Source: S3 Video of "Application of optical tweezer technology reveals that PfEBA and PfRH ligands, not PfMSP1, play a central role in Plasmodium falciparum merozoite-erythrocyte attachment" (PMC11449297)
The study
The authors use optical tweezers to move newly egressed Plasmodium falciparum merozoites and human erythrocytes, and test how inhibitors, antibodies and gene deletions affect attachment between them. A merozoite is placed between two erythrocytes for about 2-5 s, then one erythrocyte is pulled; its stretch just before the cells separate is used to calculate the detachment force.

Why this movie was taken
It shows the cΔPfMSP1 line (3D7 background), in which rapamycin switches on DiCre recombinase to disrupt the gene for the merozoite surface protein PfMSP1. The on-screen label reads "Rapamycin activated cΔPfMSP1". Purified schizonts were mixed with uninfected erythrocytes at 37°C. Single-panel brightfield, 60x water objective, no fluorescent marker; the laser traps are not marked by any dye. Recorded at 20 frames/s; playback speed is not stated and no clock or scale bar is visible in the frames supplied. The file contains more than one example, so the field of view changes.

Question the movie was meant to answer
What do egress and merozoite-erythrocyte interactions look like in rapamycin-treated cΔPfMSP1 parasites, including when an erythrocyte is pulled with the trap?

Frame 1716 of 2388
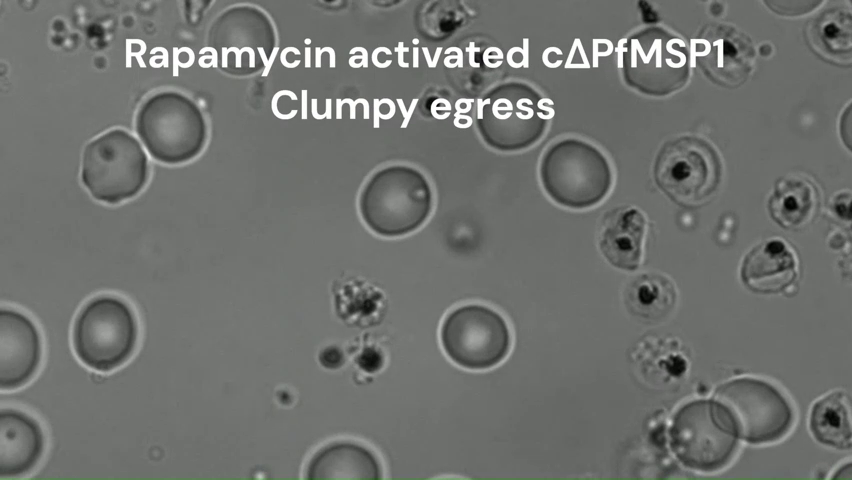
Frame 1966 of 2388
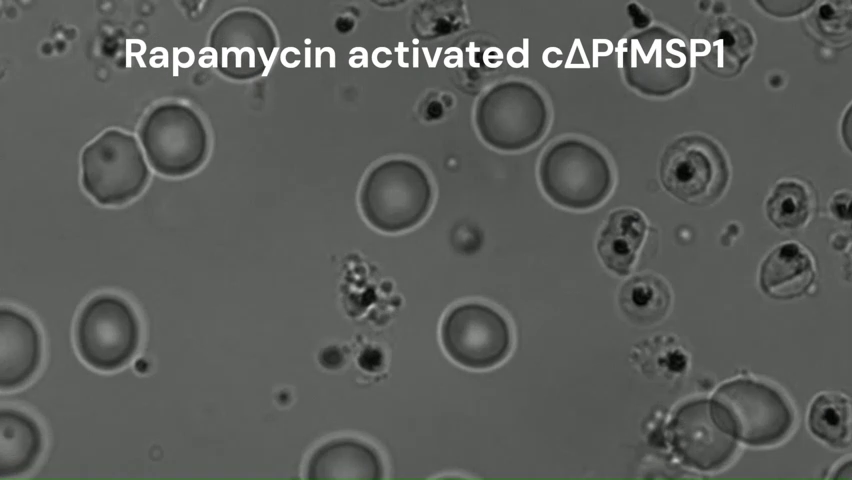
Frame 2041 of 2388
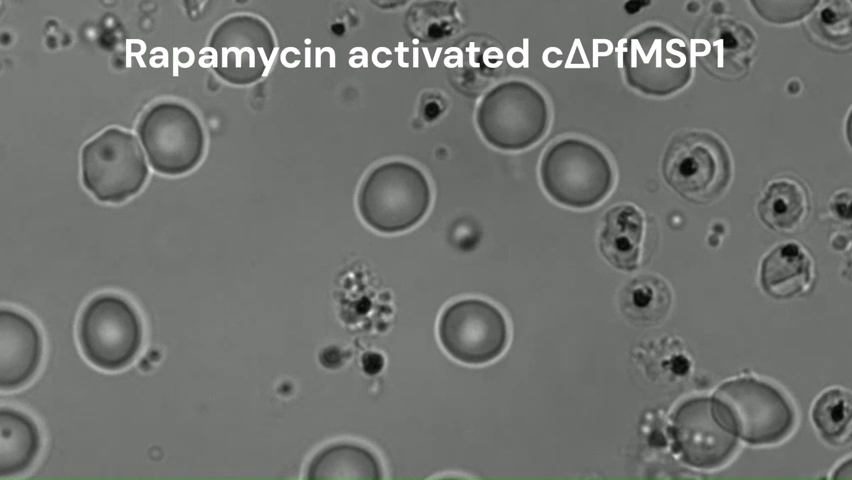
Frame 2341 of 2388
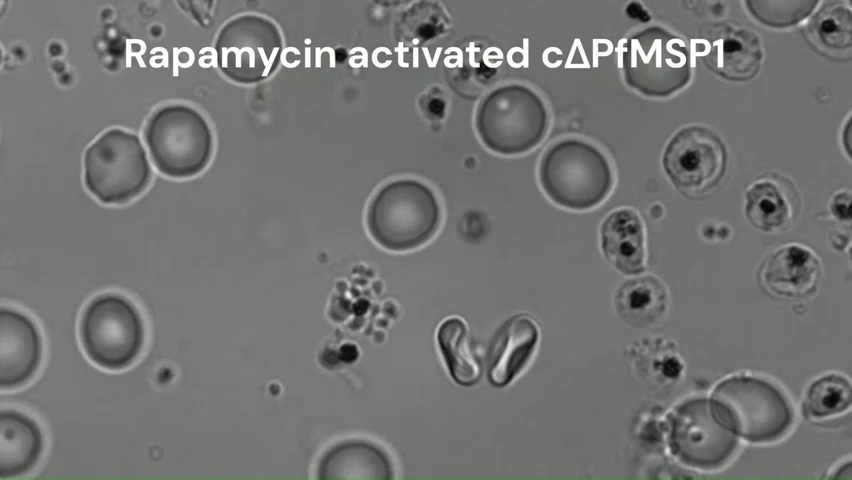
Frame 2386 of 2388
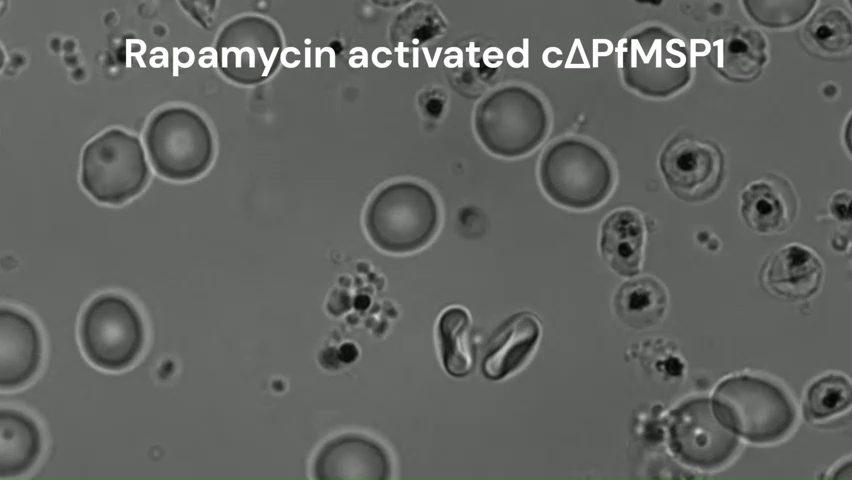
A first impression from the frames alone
A merozoite leaving the cluster trails a thin curved strand. Seen in the denser frames used for the notes: a merozoite moves out joined to the cluster by a thin strand, then is free by about frame 2085. Inference: this is a candidate physical tether, such as host skeleton, vacuole membrane or a residual-body stalk from unfinished cytokinesis, and it may yield to trap force. It distinguishes tethering from simple surface stickiness better than anything else in the movie.

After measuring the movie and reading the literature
Parasite leaving a clump drags it, then separates
In one event, a malaria parasite drawn away from a clump lacking MSP1 took the clump's centre with it, which sprang part-way back on separation; the thin curved 'strand' between them is more likely the out-of-focus edge of the next parasite than a visible tether.

The mechanism cannot be tested here. There is no label, no trap position, no matched control movie, and 1 of 1 usable event, sampled every fourth frame.

Parasites lacking MSP1 leave the red cell badly, and daughter merozoites stay clumped round the dark hemozoin crystal. Does one leaving such a clump trail a strand?

The departure is real. At frames 2069-2081 a merozoite moves off the lower right of the second clump. In two decoded frames, 2077 and 2081, a thin dark curve lies behind it, well above noise. By 2085 the merozoite is separate. It is carried to the erythrocyte later used for testing, so a trap was probably pulling it (inference).

The curve is weak evidence for a strand. It forms most of a merozoite-sized ring round a bright centre. A grey round body, then a sharp merozoite, occupy that place in 2085 and 2089. A bright gap lies on the direct line to the pulled merozoite, and no remnant shows after separation. A free merozoite elsewhere shows similar defocus contrast and flips to a dark body within four frames, but its ring is wider and fainter, so the match is only partial. I give a defocused neighbour 65-70% and a true strand 20-25%.

The clump also responded. Its hemozoin moved 16.7 px, about 1.9 um, along the line towards the merozoite, stepped back 6.9 px as they separated, and was near its start by frame 2133. Their distance was 41-49 px before and 65 px after. This favours a compliant link that gave way (about 65%). Several measurements weaken it: background patches wandered by up to 3.6 px, partly the same way; hemozoin area changed; and most of the return was slow, which would also fit a trap acting directly on the clump and moving away. The authors note that traps near hemozoin throw clumps away. Simple stickiness predicts the same recoil, so the claim that this separates tethering from stickiness is not supported.

Nothing repeats it: the other clump gave no usable pull, and neither wild-type movie offered a comparable one.

The paper reports clumpy egress in 84% against 7%, and Fig 2b and S5 Fig plot only erythrocyte attachment. Its review file already mentions the 'stringy egress net' and picking off edge merozoites. MSP1-linked trapping and joined merozoites in actin-1 mutants are published. What is left is one recorded drag and part-recoil.

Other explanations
For the curved line. A: true membrane or host-skeleton strand, about 20-25%. For: drag and recoil; 'stringy egress net' in the review file. Against: bright gap, no remnant, merozoite-sized ring. B: residual-body stalk from unfinished division, about 4%; known in PfACT1 knockout, no specific evidence here. C: motion blur or compression, about 3%; neighbours are sharp in the same frames. D: fringe alone, about 3%.
For the drag. E: direct optical or thermal trap effect on the clump, about 25%. For: authors say traps near hemozoin throw it and attached merozoites away; slow relaxation after separation. Against: motion was towards the merozoite and the fast step back coincided with separation. F: field or focus change, about 10%; too small in the patches to give all 16.7 px. G: surface stickiness rather than a tether is one form of the link in (1); it predicts the same drag and recoil and is not excluded.

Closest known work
Nearest: PMC11449297 (source; opened by passages and review file). Same clumps, 'stringy egress net', and statement that edge merozoites can be picked off by trap. Left as new: one recorded drag and part-recoil of the clump on separation.
PMC4608996 (opened, passages): MSP1 truncation traps merozoites in partly ruptured cells; MSP1 binds spectrin; no pulling found.
PMC5557482 (opened, passages): PfACT1 knockout merozoites stay joined to the food vacuole by continuous plasma membrane; a true tether, different gene.
PMC8479079 (opened, passages): PfMSA180 loss blocks egress; less close.
PMC11414934 (opened, passages): GPI loss frees MSP1 and MSP2 from the membrane; no pulling found.
PMC4853479 (abstract in search only): PfMOP loss leaves partly divided agglomerates.

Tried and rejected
Noise and splicing: rejected. Field drift as the whole cause: rejected, but a few px remain possible. First hemozoin tracker jumped between dark bodies; replaced by nearest-neighbour tracking. Match of the C to an isolated defocused merozoite: only partial, counts against my reading. Hand-placed merozoite points and centroids differ by up to about 6 px at 2069-2073, where the body is faint. Tracking of the first-scene merozoite after 649 ran onto an erythrocyte and was discarded. Repeats and wild-type pulls: none usable. Searches: no merozoite-from-clump force measurement seen.

